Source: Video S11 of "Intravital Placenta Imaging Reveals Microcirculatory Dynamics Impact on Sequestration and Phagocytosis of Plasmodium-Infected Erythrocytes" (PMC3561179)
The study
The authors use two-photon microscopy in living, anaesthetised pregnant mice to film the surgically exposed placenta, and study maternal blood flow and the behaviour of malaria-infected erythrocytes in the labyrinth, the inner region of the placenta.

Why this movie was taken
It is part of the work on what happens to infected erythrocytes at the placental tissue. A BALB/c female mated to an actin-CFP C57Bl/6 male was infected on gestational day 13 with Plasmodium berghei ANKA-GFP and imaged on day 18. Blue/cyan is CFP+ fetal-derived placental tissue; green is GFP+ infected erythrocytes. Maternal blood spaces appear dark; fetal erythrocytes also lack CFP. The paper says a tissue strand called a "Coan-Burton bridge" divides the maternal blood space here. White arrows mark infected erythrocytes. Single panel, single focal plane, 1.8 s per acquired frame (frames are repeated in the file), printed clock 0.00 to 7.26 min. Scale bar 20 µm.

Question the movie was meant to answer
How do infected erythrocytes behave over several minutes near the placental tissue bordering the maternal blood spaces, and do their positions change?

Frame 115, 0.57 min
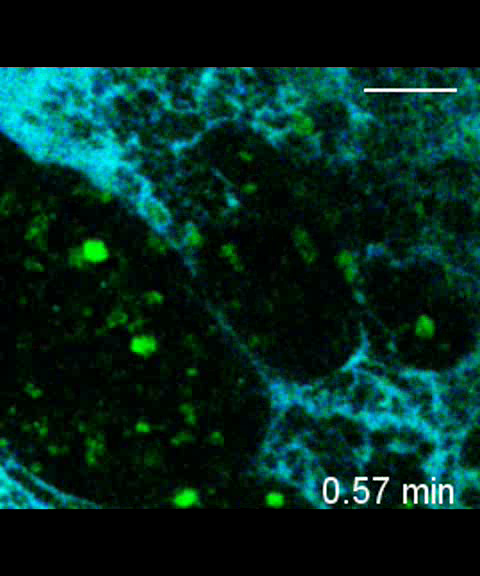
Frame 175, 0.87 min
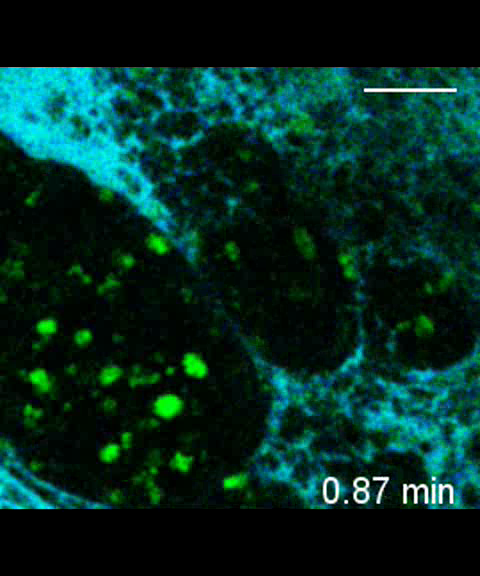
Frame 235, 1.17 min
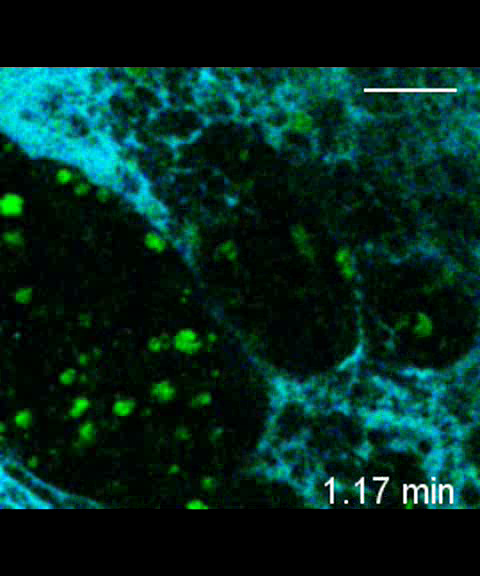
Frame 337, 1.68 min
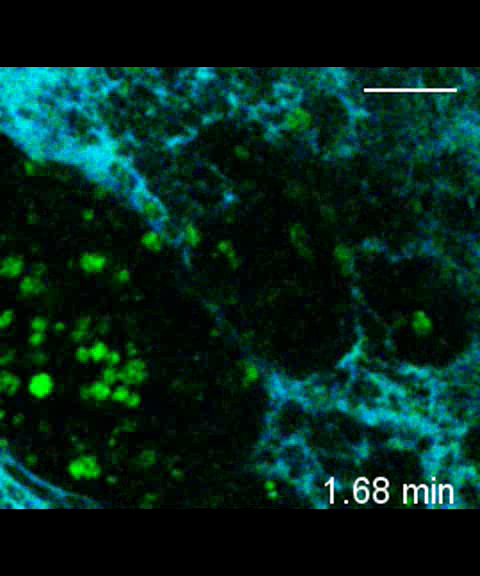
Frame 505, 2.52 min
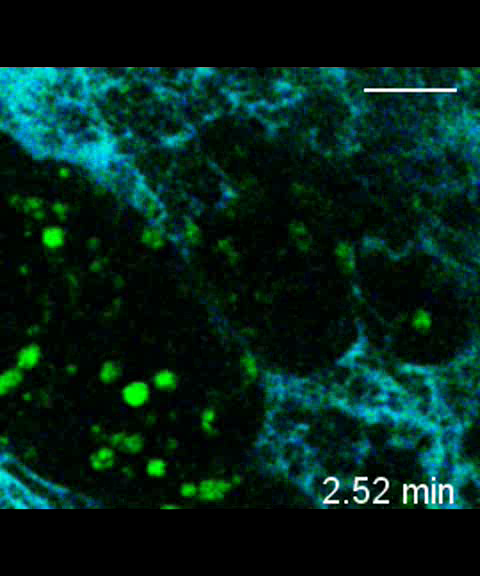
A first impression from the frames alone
GFP signal enclosed by fetal CFP+ tissue: possible internalised parasite material. A hole in the CFP+ border looks dark at 0.00-0.48 min. From about 0.57-0.60 min it contains GFP signal surrounded by CFP, and this stays for about two minutes, distinct from the arrowed cell and from the GFP body at the junction. Inference: a trophoblast cell has taken up parasite material, or an infected cell sits in a tiny maternal sinus within the tissue. Trophoblast cells are known to be phagocytic. The signal first appears at a focal shift, so the uptake itself is not seen.

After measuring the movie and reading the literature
Parasite-green spot in a placental tissue pocket
One small, still, parasite-green spot really does sit in a hole in the fetal placental tissue of one movie, but it was there before the focus shifted onto it, and a single focal plane cannot tell a parasite lodged in a surface pocket from one swallowed by a placental cell.

The test that would decide this finding cannot be run: no z-stack, plasma dye or membrane marker accompanies this single-plane movie. What follows concerns one spot in one movie.

The placental labyrinth is a sponge of fetal trophoblast bathed in maternal blood. In malaria, infected red cells settle against this tissue, and some are eaten by it. The first reader saw a GFP spot in a small CFP-ringed hole and asked whether a trophoblast cell had taken up parasite material.

The spot is real. CFP is drawn as cyan, so green alone misleads; subtracting blue leaves a 2.6 x 1.8 um body 7-8 um from the arrowed cell. It is the only one of 88 dark minima in the CFP tissue with a strong excess, 62 against a median of 11 and a next value of 27; in an earlier window the margin is thinner, 43 against 32. It holds for about three minutes.

Its appearance is best read as a change of plane. It follows a focal index measured elsewhere in the tissue (rho 0.89, frames 37-139), while the junction body brightens and the arrowed cell dims; later the correlation vanishes (0.04). It is faintly visible at 0.18-0.27 min, before the reader's onset.

Is it enclosed? At first 88% of in-plane directions meet CFP, against 29-46% for the arrowed cell. This falls, with one rebound to 79%, to 54% after 3 min. The blood-side wall fades from about 180 to 115, 47 and 29 grey levels, while the tissue-side wall goes from 190 to 119. That suits a pocket opening to the blood out of plane, but a thin wall lost to blur would look the same, and a faint signal remains. Video S7 has one ringed hole that opens similarly, and S8 one cell in a recess the authors call a niche. I lean towards a pocket (about 45%) over internalised material (about 35%); the small, still, ringed body speaks for the latter. The connection to blood and any uptake are both inferred.

The paper does not mark this spot; Figure 8A arrows two other cells. It reports both explanations: stationary cells in niches (Figure 7B), and parasite material inside fetal macrophages, other fetal cells and syncytiotrophoblast (Figure 8E,F). Later papers from the group report trophoblasts engulfing infected erythrocytes in histology and culture. What is left as new is one unmentioned live example, so I score it low.

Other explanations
1. Parasite material or an infected cell internalised by trophoblast or a fetal macrophage. About 35%. For: a 2.6 x 1.8 um body in a CFP-poor hole, 0.88 enclosed at first, still for about 3 min and moving with the wall; the paper shows such cells in fixed sections. Against: the near-closed ring weakens in later planes; no uptake seen; no membrane, plasma or lysosome marker.
2. An infected cell in a small maternal channel wholly inside the tissue. About 10%. For: a CFP-poor lumen. Against: no movement and no other cells pass in 3 min, although stasis is common in this tissue.
3. Axial blur from an infected cell just outside the plane. About 6%. For: focus dependence. Against: hole and GFP coincide for about 2 min.
4. Autofluorescence or spectral artefact. About 4%. For: no uninfected control. Against: the only one of 88 minima with a strong excess.
5. New uptake event at 0.57 min. Under 1%: weakly visible at 0.18-0.27 min, and onset tracks focus.

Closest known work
Nearest: PMC3561179 (opened, source). Reports infected cells in niches, and parasite material inside fetal macrophages, other fetal cells and syncytiotrophoblast in fixed sections. Same tissue, stage and parasite; all that is left as new is this one unmentioned live example.
PMC4077027 (opened by passage): Figure 1B,C legend describes engulfed infected erythrocytes in trophoblasts of infected mouse placenta near term. Same claim in histology; not live.
PMC6305765 (opened by passage): cultured trophoblasts take up P. berghei-infected erythrocytes (parasite RNA), reduced by bradykinin receptor 2 blockade. Same process in vitro.
PMC6521392 (abstract only): haemozoin in human syncytiotrophoblast and Hofbauer cells. Related end state, different species.

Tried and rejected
A first hole census with a strict enclosure cut-off missed the known spot, so it was discarded. A looser score finds the spot as the top hit in two of four main-movie windows (0.83, 0.75), but many top scores there and in S7, S9 and S12 come from text or near-saturated CFP (blue about 250); only dark-centred cases were followed up by eye, so absence elsewhere is not established. The spot's correlation with focus vanishes after 0.5 min (0.04). My earlier statement that the blood-side wall had gone by 3.5 min (26 vs 163) is withdrawn: the white arrows cross that profile. Whether the body leaves after 3.7 min could not be judged because focus and arrows obscure it.

